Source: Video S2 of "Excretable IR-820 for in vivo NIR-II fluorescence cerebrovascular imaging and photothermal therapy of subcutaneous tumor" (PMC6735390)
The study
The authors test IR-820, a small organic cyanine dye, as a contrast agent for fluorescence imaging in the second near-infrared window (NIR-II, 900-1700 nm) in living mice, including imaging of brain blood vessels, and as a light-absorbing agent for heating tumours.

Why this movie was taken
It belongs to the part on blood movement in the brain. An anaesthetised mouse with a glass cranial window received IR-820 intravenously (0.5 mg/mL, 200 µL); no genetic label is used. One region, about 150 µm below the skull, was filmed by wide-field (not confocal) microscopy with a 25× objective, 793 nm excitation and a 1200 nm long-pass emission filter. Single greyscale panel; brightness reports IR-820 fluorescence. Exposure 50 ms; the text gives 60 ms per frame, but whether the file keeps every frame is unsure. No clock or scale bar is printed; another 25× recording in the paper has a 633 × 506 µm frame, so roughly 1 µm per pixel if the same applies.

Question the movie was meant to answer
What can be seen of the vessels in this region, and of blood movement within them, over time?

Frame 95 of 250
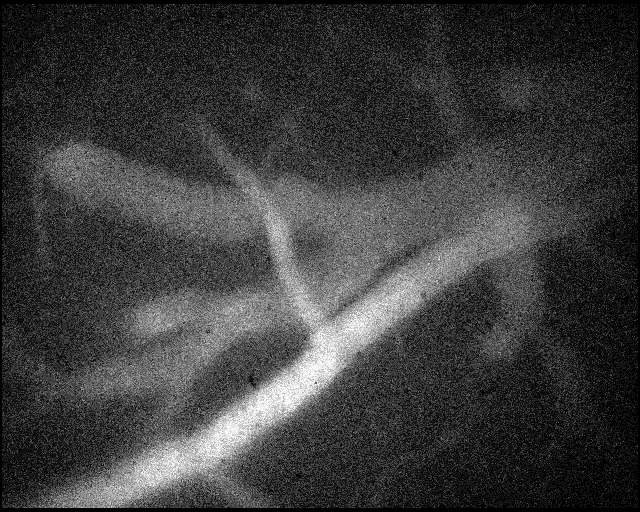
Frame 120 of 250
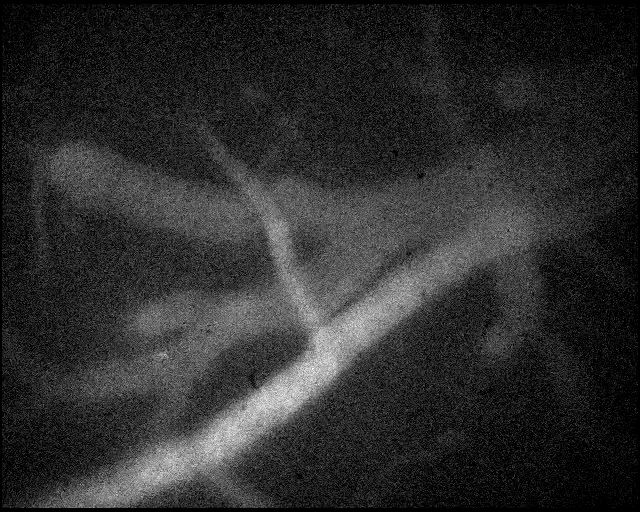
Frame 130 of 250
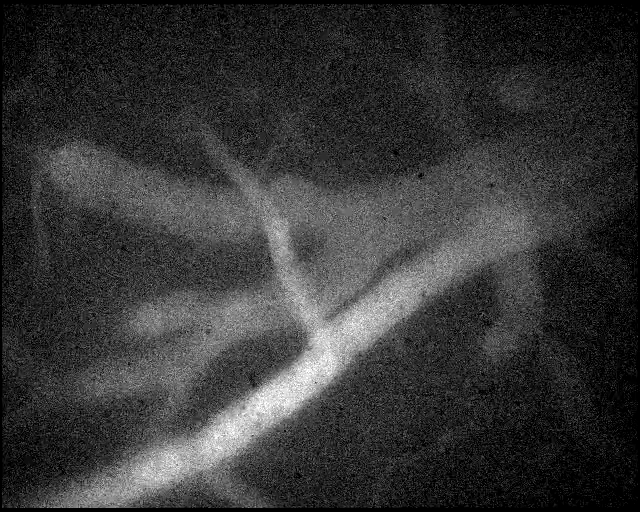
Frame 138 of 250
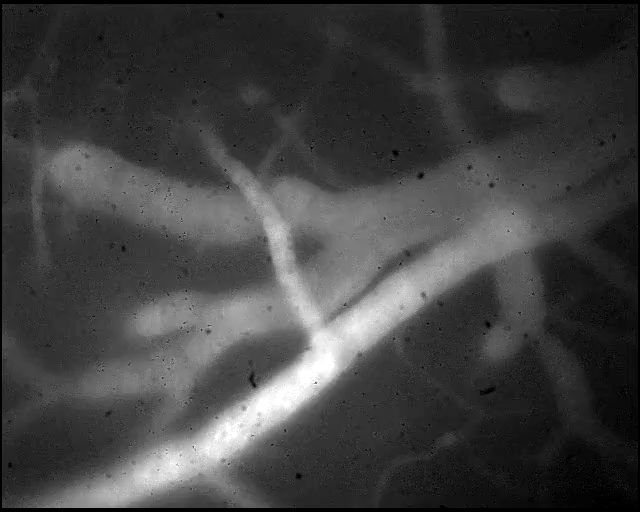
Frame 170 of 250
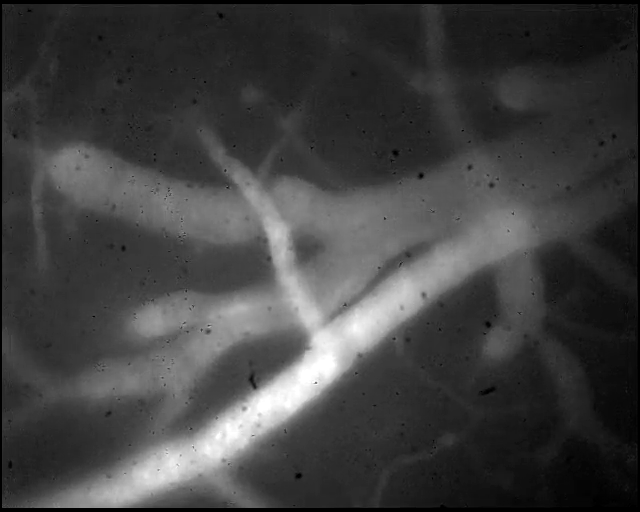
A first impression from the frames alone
Moving bodies may be brighter than plasma alone could make them, so dye-dense particles or dye-loaded cells rather than plasma gaps. Seen: compact bright points stay visible above the noise and above a deep, out-of-focus venous dye column (a point in the upper limb at frame 114, another in the lower limb at frame 120). In frames 149-154 a body is visible in a vessel that is itself too dim to see at rest. Established: a cell-free gap can be no brighter than pure plasma filling the same lumen, and in a wide-field view a gap a few micrometres deep adds little to a vein tens of micrometres thick. Inference: at least some bodies probably hold more dye than the surrounding plasma, such as dye-protein aggregates, lipid-bound dye or dye-loaded cells. The notes treated all candidates as equally likely; this brightness argument ranks them. Unsuspected aggregates would matter for an injectable dye, and flow-tracking bodies would be a useful free tracer.

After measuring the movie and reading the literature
Some flowing spots outshine dyed plasma
In one film of mouse brain vessels after injection of the dye IR-820, at least one bright spot carried by the blood, and probably others, is brighter than a gap of pure dyed plasma should be, so it may be a cell or particle that has gathered dye; which of these was not tested.

The tests that would settle this - raw frames, an inert plasma dye, dye-treated blood on a slide, co-labelled cells - could not be run, and one of the tests I added came out weaker than the first. The claim is therefore narrower than the first reader's.

The bodies themselves are real. In frames 112-130, subtracting the resting image leaves 16 bright points and no dark ones (z>6), and they travel along veins from frame to frame, including the points named at frames 114 and 120.

IR-820 binds serum proteins, so a stretch of blood without red cells glows more than whole blood, but only by H/(1-H), where H is hematocrit. The paper's own blood counts give H about 40% (Table S2), so a gap can add about 0.67 of the resting signal, or 0.82 at 45%. In a fine vessel in frames 151-152, one passing body adds 3.6-4.0 times the resting signal, or 2.6-5.6 across background models. That is hard to explain by a gap. A second body, in another fine vessel at frame 51, gives only 1.3-1.8; a gap in densely packed blood could do that.

In the veins, 13 or 14 of 14 spots are brighter than a gap as deep as it is wide, depending on assumed vein depth. Only 3 of 14 exceed a gap running through the whole vein, and none if I halve their relative brightness as a harsh test. Simulated gaps are broader and weaker than the spots.

So at least one body, and probably more, outshines plasma (about 80%). What it is remains untested. A crude flux of 1,200-2,600 per uL lies below the paper's leukocyte counts of 2,900-5,100 and far below red cells or platelets. But it would require labelling a quarter or more of leukocytes, whereas intravenous ICG stained mouse leukocytes only very faintly. Aggregates face their own objections: light scattering of IR-820 in serum shows only particles of a few nanometres (Figure S1), and the paper says aggregation quenches the dye.

The paper already tracks such a spot in Figure 5B to obtain 726 um/s, and a macaque ICG study tracks 'bright points' in capillaries. Neither, in the passages read, asks what they are. Only the brightness comparison is new. It comes from one movie; Video S1 could not test it, and pixel size, frame interval and vein depth are assumed.

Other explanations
1. Cell-free plasma gaps for all bodies (about 15%). For: 11 of 14 venous bodies stay within a full-depth gap's brightness; pass 2 fits a gap if local hematocrit is about 0.6. Against: pass 1 needs hematocrit about 0.72-0.85 at rest; venous spots are narrow, so a full-depth gap would have to be a thin standing sheet of plasma. A mixture of gaps and dye-rich bodies is possible.
2. Aggregates, lipid- or protein-bound dye, debris (about 37%, within the preferred class). For: any number is possible, and cell labelling by intravenous ICG was poor in print. Against: DLS of IR-820 in serum shows one population averaging 6.6 nm and nothing beyond about 14 nm (Figure S1, a check, in vitro, plotted range only); the text says aggregation quenches the dye and serum binding prevents it.
3. Display, codec or noise artefact (about 3%). Against: ordered motion along vessels and no dark counterparts in 112-130. Codec smear probably prolongs traces in 152-153.
4. Focus or tissue movement (about 2%). It makes paired bright/dark vessel edges and affected pass 2 (about 1.4 px shift), but not compact travelling points.

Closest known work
Nearest: PMC7086344 (opened). ICG in macaque cortex, NIR-II wide-field: 'numerous bright points' move along capillaries and one is tracked at 0.65 mm/s. Same phenomenon and same use; other dye and species; passages read do not ask what the points are. Left as new: only the brightness comparison with the plasma limit, for IR-820.
PMC4631782 (opened): ICG strongly labels a small share of blood cells in vitro (0.8% in mouse PBMCs) and myeloid cells after depot injection; intravenous dye labelled very faintly. A possible mechanism, and also evidence against it here.
PMC13308621 (opened): red cells and neutrophils deliberately loaded with ICG/DiR are tracked singly in mouse brain; labelling was deliberate.
PMC5862886 (opened): p-FE in mouse brain; follows the flow front. PMC12456867 (opened): two-photon free and liposomal ICG; nothing on bright flowing bodies in passages read.
PMC10488082 (search opening only): ICG emission falls with H-aggregation.

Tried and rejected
Bright/dark detection in 96-111 and 138-174: speckle and drift, about as many dark as bright in the latter (233 and 186). Max-projections of long-exposure frames: dominated by edges of the artery branch. Video S1 as a control: too crowded. Simple-flank resting contrast (2.1 upper, 3.35 lower) was biased by haze; replaced by fits with several backgrounds. Third stretch of the second fine vessel: overlaps the vein, fit meaningless. Vessel-length equivalents (228 and 352 px) share the same resting value, so are not independent. My first report used hematocrit 45% and one pass only; the second pass and per-body counts weakened it. Literature search ran out.

